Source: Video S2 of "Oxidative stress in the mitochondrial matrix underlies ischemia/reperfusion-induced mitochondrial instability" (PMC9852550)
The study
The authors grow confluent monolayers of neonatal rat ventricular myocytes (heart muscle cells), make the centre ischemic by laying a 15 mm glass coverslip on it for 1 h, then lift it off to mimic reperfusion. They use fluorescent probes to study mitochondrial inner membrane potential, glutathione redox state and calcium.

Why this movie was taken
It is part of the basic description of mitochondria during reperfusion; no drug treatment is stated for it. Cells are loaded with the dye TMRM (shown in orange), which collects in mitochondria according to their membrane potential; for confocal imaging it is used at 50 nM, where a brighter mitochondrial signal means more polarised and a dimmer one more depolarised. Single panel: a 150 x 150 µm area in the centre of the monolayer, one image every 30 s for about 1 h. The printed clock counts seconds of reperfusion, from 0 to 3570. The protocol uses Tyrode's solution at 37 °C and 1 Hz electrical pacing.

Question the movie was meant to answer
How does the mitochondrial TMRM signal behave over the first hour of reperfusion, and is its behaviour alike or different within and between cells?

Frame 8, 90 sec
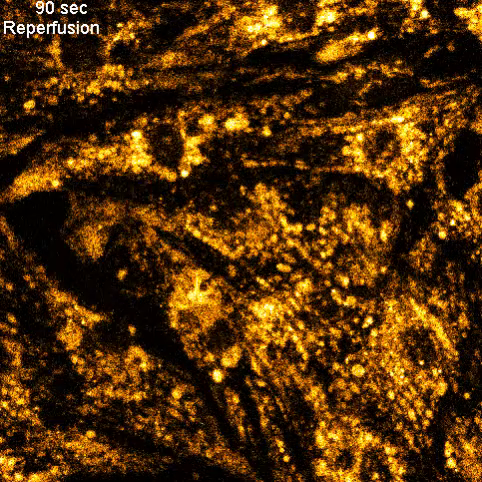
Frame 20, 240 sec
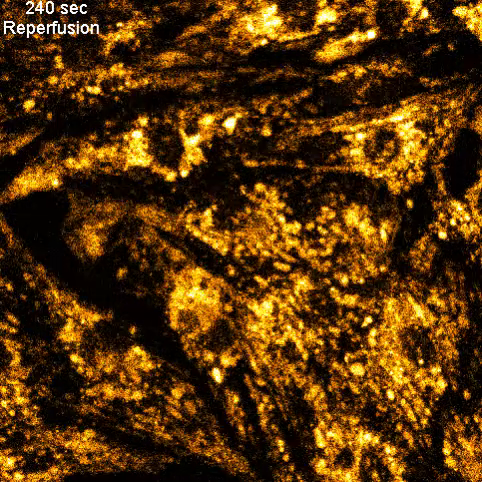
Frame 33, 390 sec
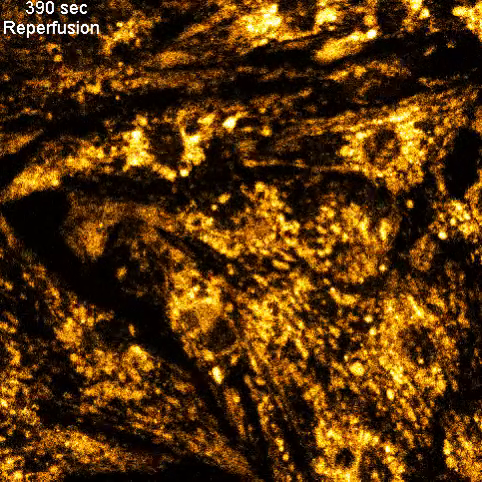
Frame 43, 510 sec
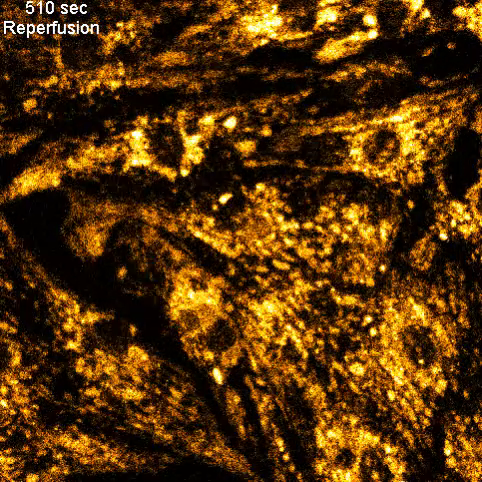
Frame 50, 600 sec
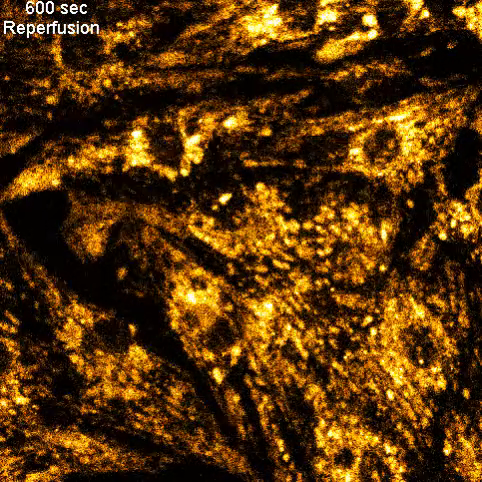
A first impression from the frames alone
Unsynchronised, reversible loss of potential in single mitochondria under a stable cell average. Seen: small groups lose TMRM within one 30 s image and regain it at the same place and outline, many times, while adjacent mitochondria and nuclei stay unchanged and no cell collapses. The notes count at least 99 of 246 sites with three or more losses and recoveries. Established: cardiac mitochondria can depolarise reversibly through anion channels or the permeability transition pore, and in other work oscillation can recruit a whole cell. Inference: after this ischemia the network stays below the recruitment threshold, so a cell-average trace would report recovery and hide the instability.

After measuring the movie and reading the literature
Single heart-cell mitochondria flicker while cells look steady
After simulated ischemia, about a quarter of the mitochondrial spots followed in one heart-cell sheet repeatedly lost and regained their dye signal out of step with one another while most cells' average brightness changed little, which the source paper already reports as its main subject.

What this movie cannot show comes first. It has no matrix marker, one focal plane and no non-ischemic partner at the same light dose. Cause, channel and any recruitment threshold are therefore untested here.

What is seen is clear. After the coverslip is lifted, some mitochondria and small clumps lose their TMRM signal and regain it, again and again, at the same place. I removed duplicate frames, aligned the 120 real images and followed 440 bright sites. Of these, 111 made at least three full cycles, against none expected from measured noise. The number moves with the criterion, from 70 to 177, and is 67 of 349 when sites are picked on the median image. In 525 rapid losses the neighbourhood did not brighten in compensation: a comparable nearby gain occurred 24 times, against 18 in controls. Sideways movement is thus a poor explanation; axial movement remains open. Flickering sites shared no positive timing even a few micrometres apart, and at most 36% of them were down together. The slight negative correlation of near neighbours could reflect small movement.

The stable average is only partly right. Seven of nine regions varied by 3-7%, but two at the top dimmed by about a quarter to a third. Flicker was uneven, from 16 of 25 sites in one region to 2 of 20 in another. More than half of the down spells lasted one image, so 30 s sampling misses timing. Video S3 repeats the behaviour: 17 of 74 sites after registration.

The likeliest reading is reversible depolarisation. The paper supplies the evidence this movie lacks: a redox probe stays in place as TMRM falls, extra glutathione reduces events and cyanide suppresses them, and they persist without calcium. Light-driven flicker, seen in unstressed myotubes, is the main rival I could not remove; the lack of build-up over the hour speaks weakly against it. My event rate in the first 15 min is well below the paper's, with method differences I could not separate.

None of this is new. The legend of this video calls the TMRM flicker DeltaPsi oscillation. The text describes asynchronous clusters within each cell and contrasts them with adult cells. Figure 3B plots a steady cell-wide measure above an oscillating cluster. The reader saw something real, and it is the paper's own subject.

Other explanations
1) Lateral movement: about 4% as main cause. Against: 24 of 525 losses had a comparable nearby gain v 18 of 525 controls. For: slight negative neighbour correlation.
2) Axial movement or focus: about 6%. Not testable here. Against: neighbours stay unchanged, and Fig 3E marker stays. My own S3 marker test is weak: 3 sites, marker down/up 1.04 (10th-90th percentile 0.68-1.14), TMRM 0.33, and the marker depends on Ca.
3) Light-driven flicker of TMRM-loaded mitochondria as an important contributor: 15-25%. For: shown in unstressed myotubes (PMC4244163). Against: one image per 30 s v one per 2 s there; recoveries do not build up (107, 203, 166, 139, 140, 119 per 10 min). GSH-MEE suppression does not discriminate, since an antioxidant would reduce both.
4) Noise or compression: <1%; 0 of 440 v 111.
5) Permeability pore instead of anion channel: about 20%; the source says cyclosporin A did not prevent oscillations.

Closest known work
Nearest, opened: PMC9852550 (the source): same movie and same claim, plus redox marker, GSH-MEE and KCN tests. Nothing of the finding is left as new; only my per-region counts are not plotted there.
PMC4268014 (Solhjoo & O'Rourke 2015): attempted, not openable. Known only as cited in the source: asynchronous post-ischemic oscillation in the same monolayers, 4'-chlorodiazepam and cyclosporin A tests.
PMC7077512 (passages read): adult guinea-pig cells, laser flash, recruitment near a 60% percolation threshold; synchronised, no ischemia.
PMC4151091 (passages): oscillating and non-oscillating mitochondria and clusters in isolated cardiac myocytes.
PMC4244163 (passages): light-induced reversible TMRM flicker in myotubes, no ischemia.
PMC8278022 (abstract passages): spontaneous transient depolarisation is widespread.
PMC9146742 (passages): model of photon-stress pore flicker in cardiomyocytes.

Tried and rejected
Rejected: my earlier claim that flicker correlation fades over about 10 um. The 0.19 at short range came from all sites with slow trends; among flickering sites, detrended, there is no positive short-range correlation. My first S3 count was unregistered and S3 drifts 3 px, so I registered and recounted. Noise, drift and lateral displacement tests do not explain the flicker. Against close agreement with the paper: my first-15-min rate is 0.52 per site over all sites (1.63 in flickering sites), and 70% of sites had none, whereas the paper reports 5.07 and 4% silent. Stricter criteria, 30 s sampling, one field and different site choice could account for this; I could not test which.

